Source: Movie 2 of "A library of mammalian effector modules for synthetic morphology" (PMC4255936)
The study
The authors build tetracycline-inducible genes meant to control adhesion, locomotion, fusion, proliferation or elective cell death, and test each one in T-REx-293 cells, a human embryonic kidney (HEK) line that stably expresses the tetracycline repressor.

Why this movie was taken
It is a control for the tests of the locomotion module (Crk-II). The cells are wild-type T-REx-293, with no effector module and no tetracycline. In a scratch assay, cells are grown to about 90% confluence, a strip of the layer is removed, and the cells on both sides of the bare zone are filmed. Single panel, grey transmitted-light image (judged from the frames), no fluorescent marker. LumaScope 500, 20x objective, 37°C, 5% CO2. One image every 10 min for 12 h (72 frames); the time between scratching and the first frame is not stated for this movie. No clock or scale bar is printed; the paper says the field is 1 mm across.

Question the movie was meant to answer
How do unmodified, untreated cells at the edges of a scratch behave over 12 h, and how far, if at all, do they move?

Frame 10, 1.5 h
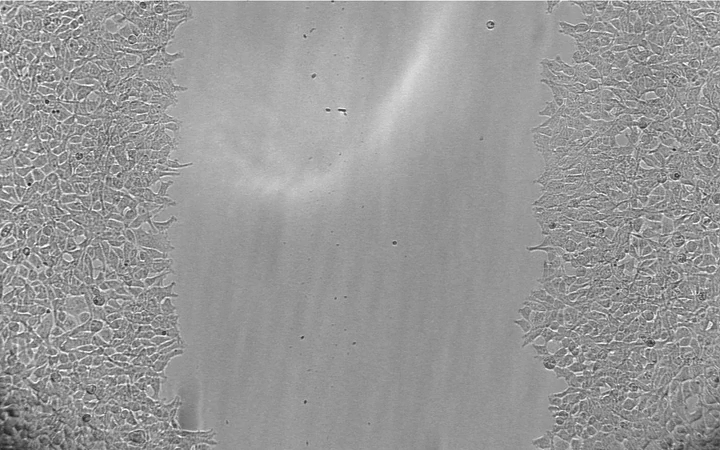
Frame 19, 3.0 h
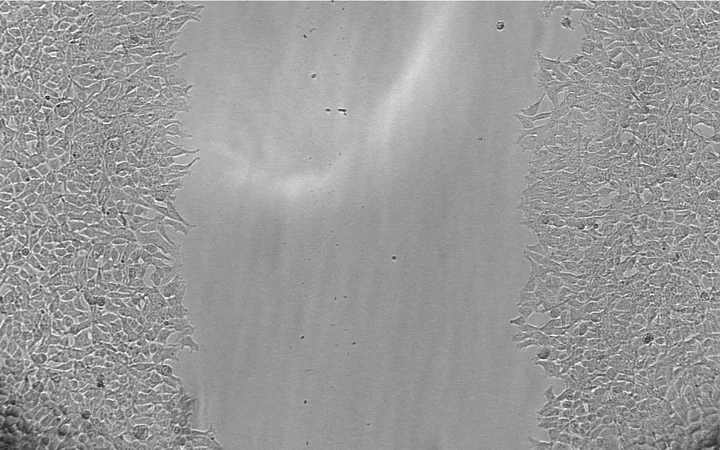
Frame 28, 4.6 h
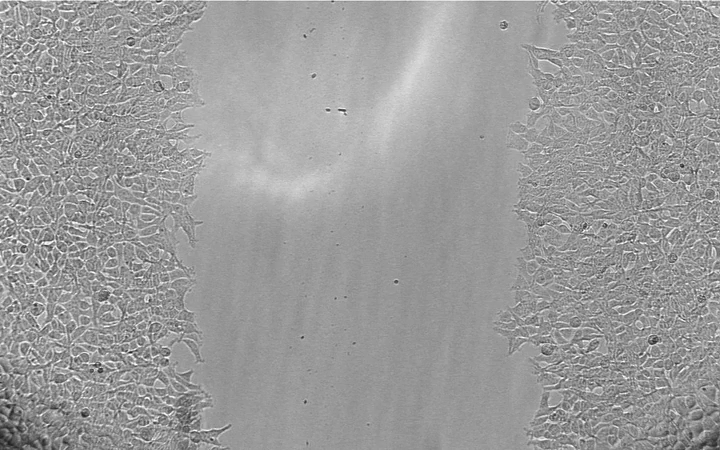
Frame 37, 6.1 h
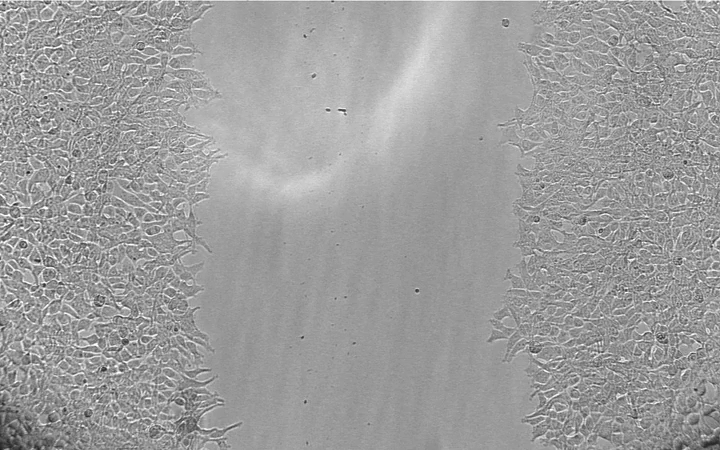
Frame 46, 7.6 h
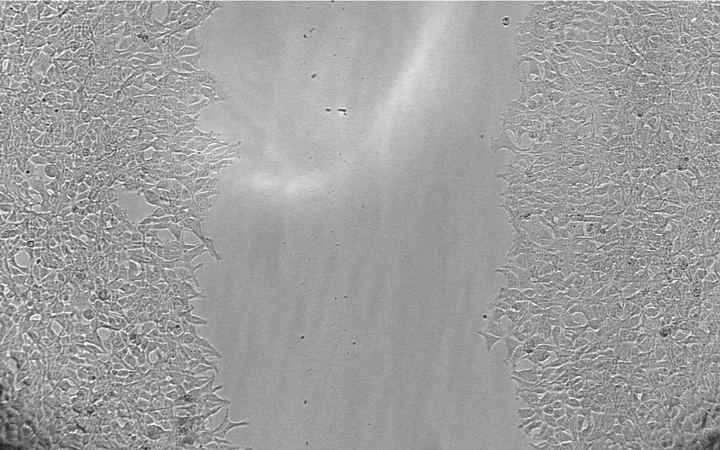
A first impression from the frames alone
A particle on the bare surface travels well over 100 µm toward a leader group while neighbouring particles stay put. The notes treat gap debris as fixed, but one particle is not. It barely moves until about 2.4 h. It then drifts parallel to the margins until about 5 h, turns toward the right sheet, and moves faster from about 5.7 h, at very roughly 60 µm/h, several times faster than the cell front. By about 7.4–7.6 h it lies at the tip of the multi-pointed group. Several other particles in the gap hold their places, so stage drift cannot explain it. Loose debris carried by convection or rolling on a slight tilt is the simplest explanation. The late turn and acceleration toward a protruding group also allow a speculative one: a process or matrix strand too thin to see in transmitted light reels the particle in, which would mean these cells probe the gap far beyond their visible margin.

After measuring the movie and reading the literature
Loose speck drifts until cells catch it
In one scratched sheet of human kidney cells, a loose speck about 5 µm wide came free, jittered and drifted about 160 µm across the bare strip until it touched the cell edge; loose debris also moves in the companion movies, and no sign was found that cells pulled it, though what drove its drift was not shown.

One particle, in one of four scratch movies, does what the first reader saw. It is about 5 µm across, lies still in the bare zone for 2.3 h, comes free, and moves 160 µm net to the right-hand sheet by frame 46. Eleven of twelve tracked neighbouring specks hold within 0.6 pixel and the twelfth within 1.6, so the stage did not drift.

The weak point of my reading comes first. In the window when the particle heads for the cells (frames 34-46) nothing else marks a flow. The only other loose body tracked moved (+4,-8) µm while this one moved (+114,+43) µm, and no further mobile speck was found in the gap interior. The cause of the drift and of its 60° turn is therefore untested.

Details that made the motion look cell-driven do not hold well. The fastest step (146 µm/h) is about 120 µm from the leader tip, with 40-42 µm/h at frames 43-44 and 83-86 at contact. The particle lands in the notch above the tip. Its heading swings around the tip direction, and sideways scatter shows no clear narrowing. No straight line was found to the tip or to the contact point; an added line one grey level deep stood out about 1.5 and 2.7 times above background scatter respectively, so fainter or bent strands remain possible.

Loose objects behave comparably elsewhere. In Movie 3, three of three travel down the frame at 115-194 µm/h, two of them turning on the way, and the one cell that passes a protruding group is not caught. In Movie 4 a particle wanders up to 83 µm from its start in open gap with similar jitter (hand-guided). In Movie 5 a particle stays fixed until the cells reach it. Jitter alone is not enough: no simulated walk matched the 2-h run of 122 µm.

After contact the particle stays with margin cells for four hours; sticking and uptake cannot be told apart.

The paper tracks only margin cells and, in the passages and Figure 6, says nothing of gap debris. The nearest paper opened shows virus particles drawn along visible filopodia at similar speed, and HEK cells overexpressing LAR grow very long processes. Reeling-in is thus possible but has no positive evidence here: 5%. Passive drift is the best reading at about 80%; the rest is mainly cell-made flow or self-propulsion. Beads over fixed cells, or a membrane label, would settle it.

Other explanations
(1) Unseen process or strand reels P in. About 5%. FOR: 12 of 12 steps in frames 34-46 advance along the net axis (an axis chosen from those steps); P ends on a cell; no other object shares its motion; mean 1 µm/min lies at the bottom of the 1-5 µm/min retrograde-flow range in PMC2518865. AGAINST: headings in the last 12 steps before frame 46 miss the tip by 10-78°; fastest far away; lands in a notch. No line was found: P to tip, 11 frames, 0.01 against background SD 0.19 (added 1-grey-level line -0.30, 2 levels -0.61); P to the contact point, 8 frames, -0.07 against SD 0.13 (added 0.5 level -0.22, 1 level -0.36, 2 levels -0.65). In 0 of 7 frames did any 30 px ray from P at any angle exceed control points, but those controls include fixed specks or cells and this test is weak. A strand fainter than about 1 grey level, bent or out of focus is not excluded.
(2) Flow made by the cells, or self-propulsion (for example a contaminant). About 14%. Nothing in the movie isolates it; the long fixed phase argues against active swimming.
(3) Pure Brownian motion. Under 1%.
(4) Stage drift or image artefact. Under 1%.

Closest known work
PMC2518865 (opened at passages), the nearest: 55 nm HPV pseudoviruses ride HeLa filopodia to the cell body at 2.2 µm/min, sometimes switching from diffusive to directed motion. Same: diffusive then directed motion ending on a cell, comparable speed. Differs: visible actin protrusions, drug tests, far smaller cargo; no protrusion seen here.
PMC9346286 (opened at passages): LAR overexpression in HEK293T gives protrusions above 200 µm; 0.2% of mock cells had one above 50 µm. Shows long processes are possible but rare in untreated cells; no debris hauling in the passages read.
PMC5712531 (abstract; passages): review; fibroblasts, endothelial and epithelial cells can engulf apoptotic cells, a possible fate of P. No long-range pulling in the passages read.
PMC3791455 (abstract only): macrophage filopodia hook surface bacteria.
Searches for debris drift in scratch assays or wells found no direct match. Left as new: nothing biological that is shown.

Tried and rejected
First track lost P at frame 19 through its velocity predictor; replaced and checked by eye. First tracks of Movie 4's particle jumped to static specks and a second returned nothing; redone from hand seeds, so its D is approximate. Movie 4 tracks c and d, and Movie 3 track e after frame 14, are not trusted. The frame 34-46 window was chosen after looking, so the simulation used each walk's best 2-h window. Tip positions are by eye. The all-angle ray search had contaminated controls and carries little weight. A search for other moving specks as a flow marker in frames 34-46 found none: two detections, one at the position of a known static speck and one faint.

